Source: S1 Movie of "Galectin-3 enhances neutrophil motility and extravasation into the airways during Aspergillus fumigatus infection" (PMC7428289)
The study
The authors infect wild-type mice and mice lacking galectin-3, a secreted sugar-binding protein, with the mold Aspergillus fumigatus through the airway, and test what galectin-3 does in the lung's defense against the fungus.

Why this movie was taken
It is part of the intravital imaging of infected lungs. Mice received conidia of strain Af293 expressing the red fluorescent protein mRFP1 (red) and were anaesthetised, ventilated and imaged by resonant-scanner confocal microscopy through an opened chest 16 h after infection. Neutrophils (blue) were labelled by intravenous anti-Ly6G antibody 5 to 10 min before imaging. The movie opens with a title card. The later frame seen has two 3D volume renderings: C57BL/6 (wild type) on top, Galectin3-/- below, with axes in µm on the lower one. No clock is visible in the frames seen, and the frame interval is not stated; whether the movie also includes time-lapse sequences or only changing views of the volumes is unsure.

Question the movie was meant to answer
How are neutrophils and fungus positioned relative to each other in the infected lung, and does this depend on galectin-3?

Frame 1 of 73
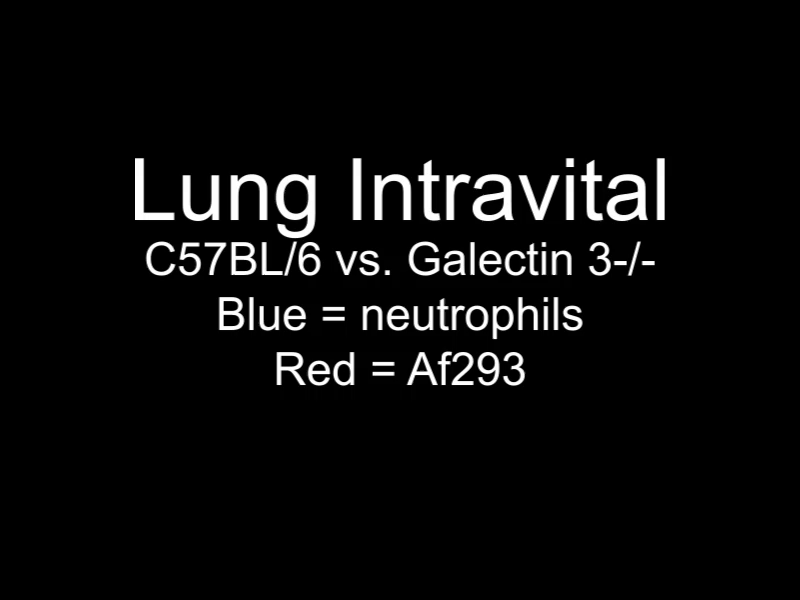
The system is the mouse lung in its first day of defense against *Aspergillus fumigatus*. Inhaled conidia settle in airways and alveoli, where they swell and, if not killed, send out germ tubes that become tissue-invading hyphae. In other studies, alveolar macrophages and epithelium sense the exposed fungal wall sugars and release chemokines and other attractants. Neutrophils then slow in the narrow alveolar capillaries, cross the endothelium and epithelium, and kill conidia and hyphae by phagocytosis, oxidants and granule proteins. Galectin-3, which binds β-galactosides on glycoproteins, could act at several of these steps, including neutrophil adhesion, migration or contact with the fungus; comparing wild-type with galectin-3-deficient lungs tests whether it affects where neutrophils sit relative to fungus.

Anti-Ly6G marks neutrophils and mRFP1 marks the Af293 fungus. Because the antibody was given intravenously only minutes before imaging, it probably labels neutrophils in or near vessels best, and may miss some already in the airspaces.

This frame is only a title card naming the two genotypes and markers, so it shows no cells. By the protocol the lungs are 16 h into infection, late enough for recruitment and probably some germination, but neither is visible yet.

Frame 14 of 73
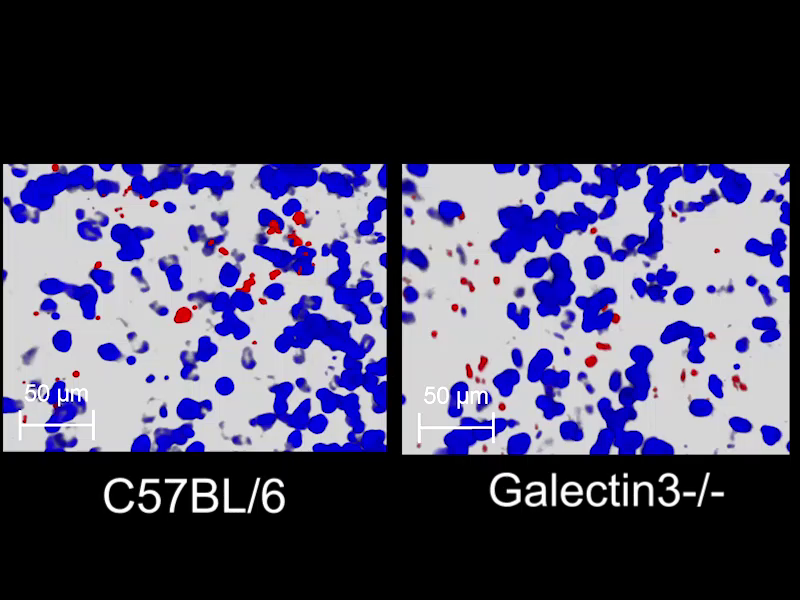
At 16 h, neutrophils have accumulated densely in both lungs, covering about a third of each field, so their arrival in the lung does not obviously require galectin-3. Many sit in clumps and cord-like chains, probably packed along capillaries or small vessels, although vessel walls are unlabelled. Since intravenous antibody selectively marks leukocytes in blood vessels in other mouse-lung work (PMC4593833), this abundance does not show that neutrophils have entered the airspaces.

The *Aspergillus* is mostly compact bodies about 4 to 5 µm across as drawn, consistent with swollen conidia. The largest compact one is about 12 µm and the longest about 17 µm; these could be short germlings, conidial clumps or several spores inside a phagocyte, and no long hyphae are visible.

In the wild-type field, about four fifths of visible fungal bodies lie within 3 µm of a neutrophil, against about a third in the galectin-3-deficient field; a randomly placed point would do so a little over half the time in either. This hints at poorer neutrophil access to fungus without galectin-3. However, only about 25 bodies per field are visible, overlap may hide depth separation, and opaque neutrophils may conceal fungus behind them. With only one view per genotype, migration cannot be judged.

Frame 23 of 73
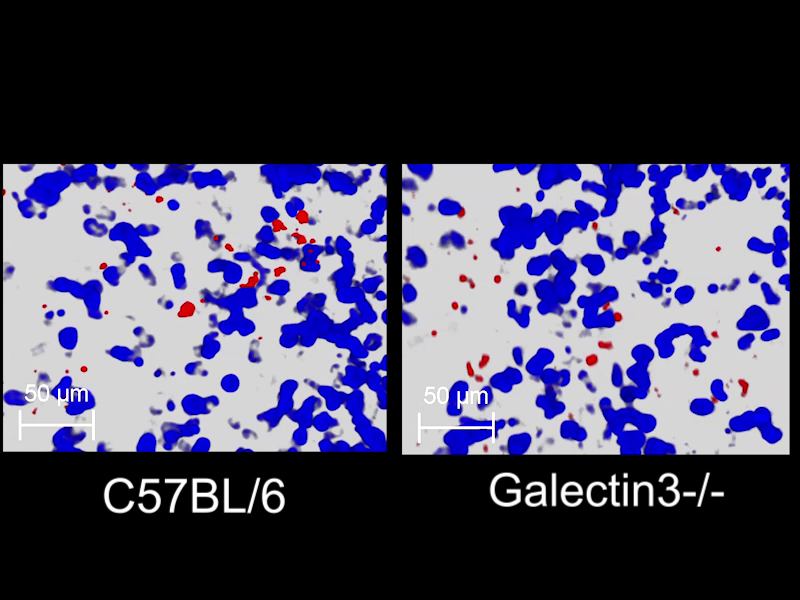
The neutrophils are alive and remodelling in both lungs. Individual cells change outline while neighbours hold theirs, so this stretch is time-lapse, not just a turning view. In the wild-type lung, a thin labelled strand appears by frame 18 between the elongated fungal body of the main cluster and a neighbouring fungal clump, then thickens, while a rounded neutrophil on the other side becomes two-lobed. The strand could be a neutrophil squeezing through a narrow space or extending a process, probably by actin-driven crawling, but contact or uptake cannot be confirmed. Cells and fungus also jump together by about 2 µm in a single step, which is tissue movement, not migration.

Galectin-3-deficient lung gains individual neutrophils in this field. One appears abruptly at frame 17 beside two resident cells at the field's edge, stays, and joins them in a branched group; it probably arrested from flow or moved in from an unseen depth. Another comes into view at frame 15 among fungal bodies in the neutrophil-poor region and persists. Paler shapes at frames 15 and 21 last one frame each, as passing cells might. Loss of galectin-3 therefore does not abolish motility or, probably, arrest, although most fungus in the sparse region still has no neutrophil beside it. No clear hyphal growth is visible in either lung.

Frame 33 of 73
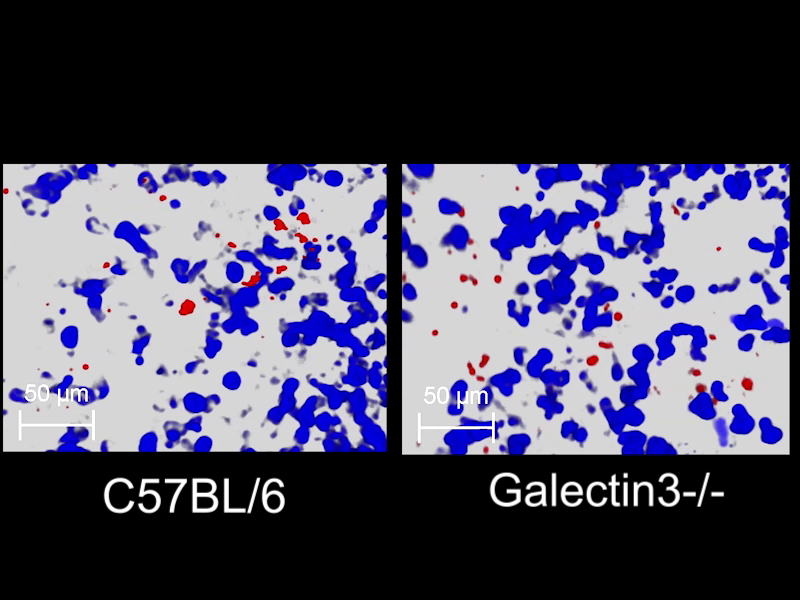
Wild-type neutrophils keep remodelling around fungus that stays almost still. Beside the elongated fungal body in the main cluster, a rounded neutrophil holds its place, but the second lobe attached to it separates by frame 25, crawls about 10 µm away and comes to lie against a neighbouring neutrophil, so the two together look V-shaped. Local engagement is therefore not permanent: one cell stays while another leaves. The strand on the other side thickens and merges with the cells below, so neutrophils now border much of that fungal body, although overlap in depth could mimic contact. The wild-type Ly6G signal also weakens through this stretch while the galectin-3-deficient signal changes much less, so thinning wild-type cells need not be shrinking or departing.

In the galectin-3-deficient lung, the branched edge group resolves into two bodies. A nearby elongated fungal body becomes compact, and from frame 27 a second fungal patch comes into view beside another neutrophil, perhaps carried or shifted in depth. In the sparse region, the neutrophil that arrived earlier grows into a full-sized outline and by frame 29 abuts one small fungal body. Other fungus there remains fixed and unattended. Any access defect is therefore not uniform across this field. Neither lung shows clear hyphal extension or confirmed killing.

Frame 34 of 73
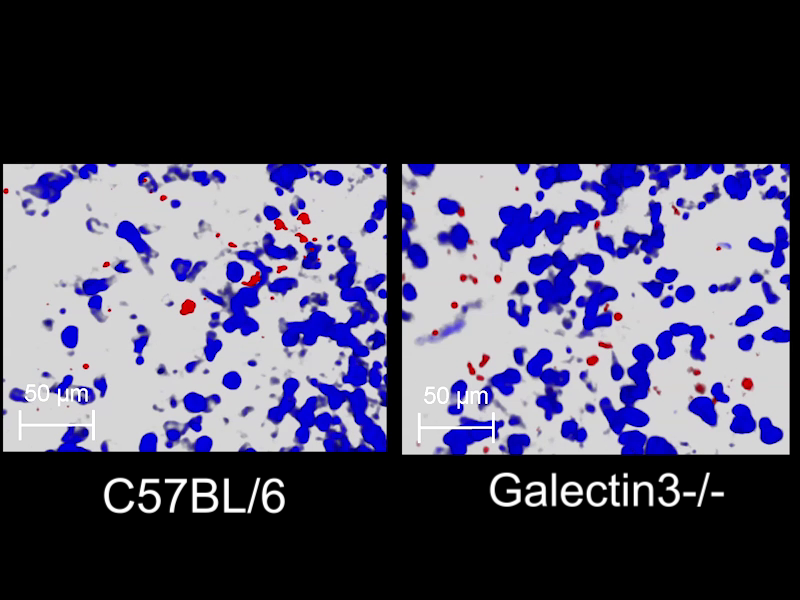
In the galectin-3-deficient lung, a neutrophil may have passed through the neutrophil-poor area in flowing blood. A faint, bent and beaded Ly6G-positive streak about 50 µm long appears where the previous frame showed only one labelled speck a few micrometres across. It is several times longer than a neutrophil and too abrupt for ordinary crawling. A cell moving during the scan could be caught at successive places in successive planes, giving this weak, segmented track along a vessel; labelled plasma or debris is also possible. As this is the first frame to show it, its departure is not seen. Pale shapes elsewhere in this lung vanish in the same step, as expected for passing cells.

If so, this area is perfused, and its lack of settled neutrophils may reflect poor arrest or exit rather than absent blood supply. The streak overlaps a fungal body that does not move, so this is not evidence of contact; the fungus may lie outside the vessel.

Wild-type neutrophils around the fungal cluster keep their positions, with the process still bordering the elongated fungal body.

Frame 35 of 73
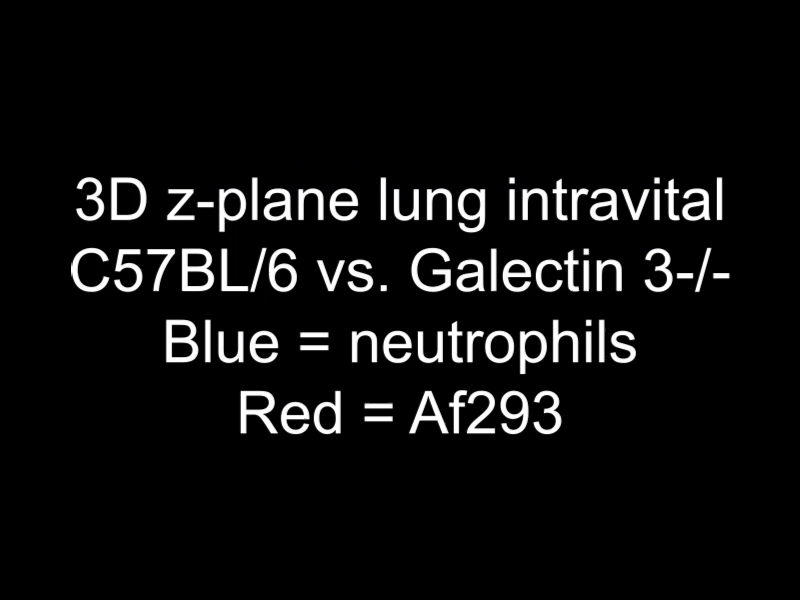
No cells or fungus are visible now: the time-lapse has given way to a title card announcing a 3D z-plane view of the same two genotypes. The last view left neutrophils bordering the wild-type fungal cluster and several galectin-3-deficient fungal bodies unattended, with no clear fungal outgrowth or clearance in either lung.

Depth is what the earlier views lacked. A neutrophil in an alveolar capillary and a conidium in the airspace can overlap in projection yet lie at different levels, or be separated by a septum often under a few micrometres thick. The coming view may expose false overlaps, but without labelled vessel or epithelial walls, close apposition still will not prove contact or uptake.

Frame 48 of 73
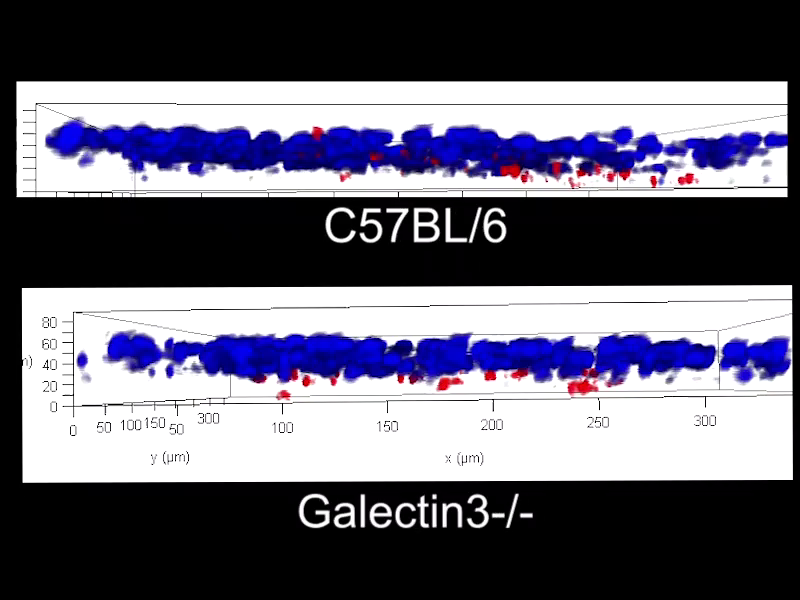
Seen from the side, neutrophils and fungus occupy partly separate depths, and the separation looks sharper without galectin-3. Galectin-3-deficient neutrophils form a dense layer, about 30 to 60 µm on the depth scale, while nearly all visible fungus lies at its lower face or below, with the deepest bodies some 10 to 20 µm clear of it. In the wild-type lung, fungal bodies also hang below the layer, but others appear within it and one near its top, and small Ly6G-positive bodies reach down among the lower fungus.

One explanation is that neutrophils held in capillaries reach fungus in the airspaces less readily without galectin-3. However, intravenous antibody may miss neutrophils already there, signal may fade with depth, perspective blurs the depth scale, and the dense layer can hide embedded fungus. Some apparent neighbours in the earlier view may have been stacked in depth. Conversely, a solid neutrophil layer lying over the fungus could have hidden bodies beneath it there, leaving mainly those in gaps visible, so the scattered fungus seen earlier without galectin-3 may partly reflect viewpoint. This single view shows position, not migration.

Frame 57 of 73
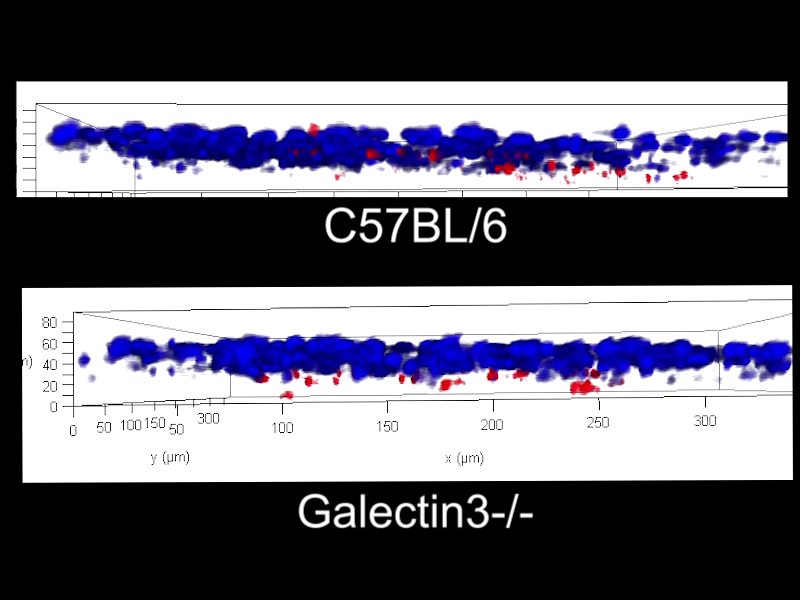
Wild-type neutrophils lie around fungus inside their own layer, and this becomes clearer as the labelled layer loosens. The axes hold still while cell outlines change, so this side view is time-lapse too. The wild-type tissue makes the same small single jump, fungus and cells together, after the same number of steps as in the earlier view, so this is very probably the same recording seen from the side, not further hours of infection.

Gaps open between wild-type neutrophils, and several *Aspergillus* bodies at mid-layer, partly hidden before, become distinct without moving relative to their neighbours. Ly6G signal is declining across the wild-type layer and the lower fungus dims with it, so fading probably uncovers fungus that was already there, with cell rearrangement perhaps contributing. It is neither fungal growth nor invasion of the layer.

Galectin-3-deficient neutrophils also remodel, and a group near one end flattens, but almost no fungus emerges within their layer. The fungal bodies stay at or below its lower face, and no labelled neutrophil clearly descends onto the deepest ones. This fits poorer mixing without galectin-3, although the layer is still dense enough to hide fungus, and neutrophils already in airspaces may be unlabelled.

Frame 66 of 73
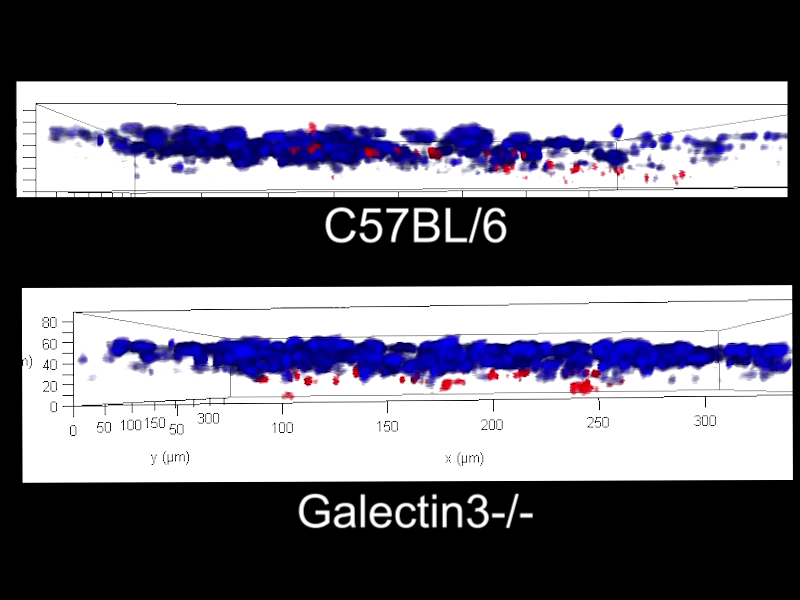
Wild-type neutrophils mostly stay where they are while their Ly6G signal weakens, the labelled area shrinking by about a quarter over this stretch. Cells at the sparse ends of the layer pale and shrink in place, gaps widen gradually, and a lone neutrophil near the top holds its position; no cells can be followed leaving. Several nearby fungal bodies also look smaller or fainter, while their sites stay fixed to within about 2 µm. Loss of both labels at unchanged positions points to falling detected signal, through bleaching or poorer light collection, rather than neutrophil departure, fungal killing or a large shift in depth. At frame 66 one bright Ly6G-positive body appears at the near edge of the wild-type volume where none was visible before, possibly a neutrophil moving into the imaged tissue.

The galectin-3-deficient layer thins more modestly, and one fungal body near its lower face becomes clearer, so some fungus there had been hidden or has shifted into view. Most visible fungus still lies at or below that face, with no labelled neutrophil clearly descending toward the deepest bodies. Wild-type fungus remains intermixed with neutrophils, so the positional contrast persists, but unequal fading through the two layers could exaggerate it.

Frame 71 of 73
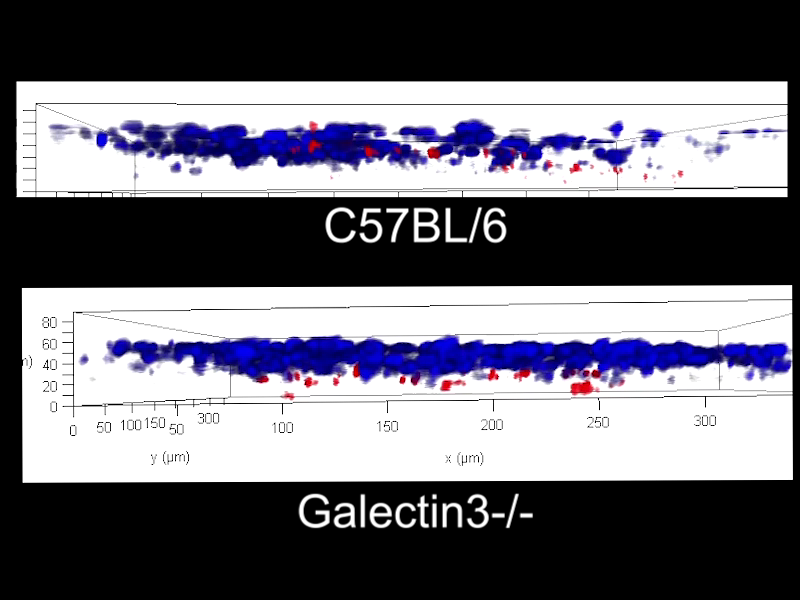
Wild-type neutrophils high in the layer probably have not flattened; they regain signal in only the shallowest planes. In frame 71 their tops brighten again as thin bands at nearly one depth, including at the sparse far end, while the tissue just below continues to pale and deep fungal bodies stay dim at the same sites. Ly6G-positive cells would not all flatten into one plane together. A change partway through the depth scan that restored detection explains the sharp boundary better than crawling or flow; a brief tissue movement is a weaker alternative.

Before that, sparse wild-type neutrophils kept paling in place, yet the bright one that appeared at the near edge widened by frame 69 and stayed. It could be crawling farther into the imaged volume, and its strong signal would fit a cell that had not been exposed to the fading the others suffered, although its nearness to the viewer may also make it look bright.

Galectin-3-deficient neutrophils barely change, and most visible fungus remains at or below their layer. Wild-type fungus still lies among neutrophils. The positional contrast therefore survives, without visible fungal outgrowth or confirmed clearance in either lung.

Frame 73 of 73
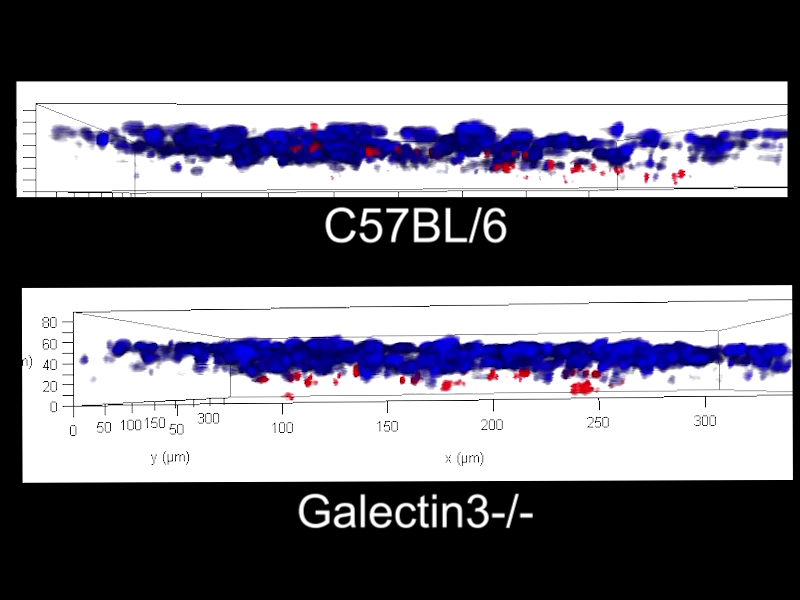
Wild-type neutrophils become full-bodied again because signal returns throughout the depth of the tissue, not because new cells flood in. The labelled area rises by about a third from the previous scan, a dense group reappears at the far end where it lay earlier in this view, and deep fungal bodies brighten at their old sites. Recovery of both labels at unchanged positions argues against a burst of neutrophil recruitment or fungal growth. The bright neutrophil that appeared late at the near edge is still there and the scene least resembles the first side view, so the recording is continuing rather than restarting. Bleaching alone cannot reverse, so restored light, gain or focus is likely, possibly after some bleaching.

Wild-type neutrophils again partly cover mid-layer fungus, and small labelled bodies, one joined upward by a thin strand, lie near the deepest fungus. Galectin-3-deficient tissue barely changes, and most of its visible fungus remains at or below the neutrophil layer. The movie therefore ends consistent with closer neutrophil–fungus mixing when galectin-3 is present, but one field per genotype, without vessel or airspace labels, cannot show whether arrest, exit or fungal contact is impaired.

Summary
In other studies, lung cells sense *Aspergillus* and recruit neutrophils, which slow in alveolar capillaries, exit and attack the fungus. Galectin-3 could affect adhesion, migration or fungal contact. The movie has no clock; imaging was 16 h after infection, so times are given as frames.

By frame 14, neutrophils were abundant in both lungs and the fungus was mostly compact bodies. Through frame 34, neutrophils of both genotypes changed shape. Wild-type cells bordered an elongated fungal body, though one neighbour crawled about 10 µm away. In the galectin-3-deficient lung single neutrophils appeared (frames 15, 17) and one came to abut a fungal body by frame 29, while several other fungal bodies stayed unattended. From frame 48, side views showed wild-type fungus within and below the neutrophil layer, but galectin-3-deficient fungus mostly at or below its lower face. For the wild type, frames 48–68 very probably replay the scans of frames 14–34. Wild-type labels faded in place until frame 70, returned first in the shallowest planes (frame 71), then throughout (frame 73). This is probably a change in signal detection, not cell flattening, loss or recruitment. Neither lung showed clear hyphal extension, confirmed fungal clearance or a wave of neutrophil recruitment.

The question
The movie answers partly. Wild-type neutrophils and fungus are intermixed: about four fifths of visible fungal bodies lie within 3 µm of a neutrophil at frame 14, and some lie inside the neutrophil layer (frames 48–73). Without galectin-3, neutrophils are equally conspicuous, but only about a third of visible fungal bodies are that close at frame 14, and most lie at or below the layer (frames 48–73). This is consistent with a role for galectin-3 in neutrophil access to fungus rather than in arrival at the lung. It is not proof: there is one field per genotype with about 25 visible fungal bodies each, the two views are not independent, local infection and anatomy may differ, the dense layer can hide fungus within or beneath it, wild-type fading uncovers more fungus, and intravenous antibody may miss neutrophils in airspaces. Contact, exit and killing are not shown.

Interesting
1. Small Ly6G-positive bodies lie near deep wild-type fungus (frames 48, 73), one joined upward by a thin strand at frame 73. They could be neutrophils or processes crossing toward airspaces, or shed fragments. Confidence is low to moderate. Label vessels, epithelium and all neutrophils genetically, then image them at higher resolution.

2. Fungus without labelled neutrophil neighbours remains compact in the galectin-3-deficient lung (frames 14–34). Alveolar macrophages or unlabelled airspace neutrophils may restrain it, or slow germination may explain it, since Af293 germinates more slowly than CEA10 in mouse airways (PMC8653827). The compact shape is fairly certain, the cause is not. Use a fungal viability reporter, label macrophages and deplete each phagocyte separately.

3. Pale Ly6G-positive shapes lasting a single frame occur in the galectin-3-deficient lung (frames 15, 21, 33), and a bent, roughly 50 µm streak appears there at frame 34; no comparable shapes were found in the wild-type top view. They could be neutrophils in flowing blood, implying perfusion with brief transit, or labelled debris. Yet one neutrophil that appeared abruptly at frame 17 stayed, so arrest is probably not lost. Confidence is low. Add a plasma dye, image a single plane at high speed, and compare neutrophil arrest and transit between genotypes.

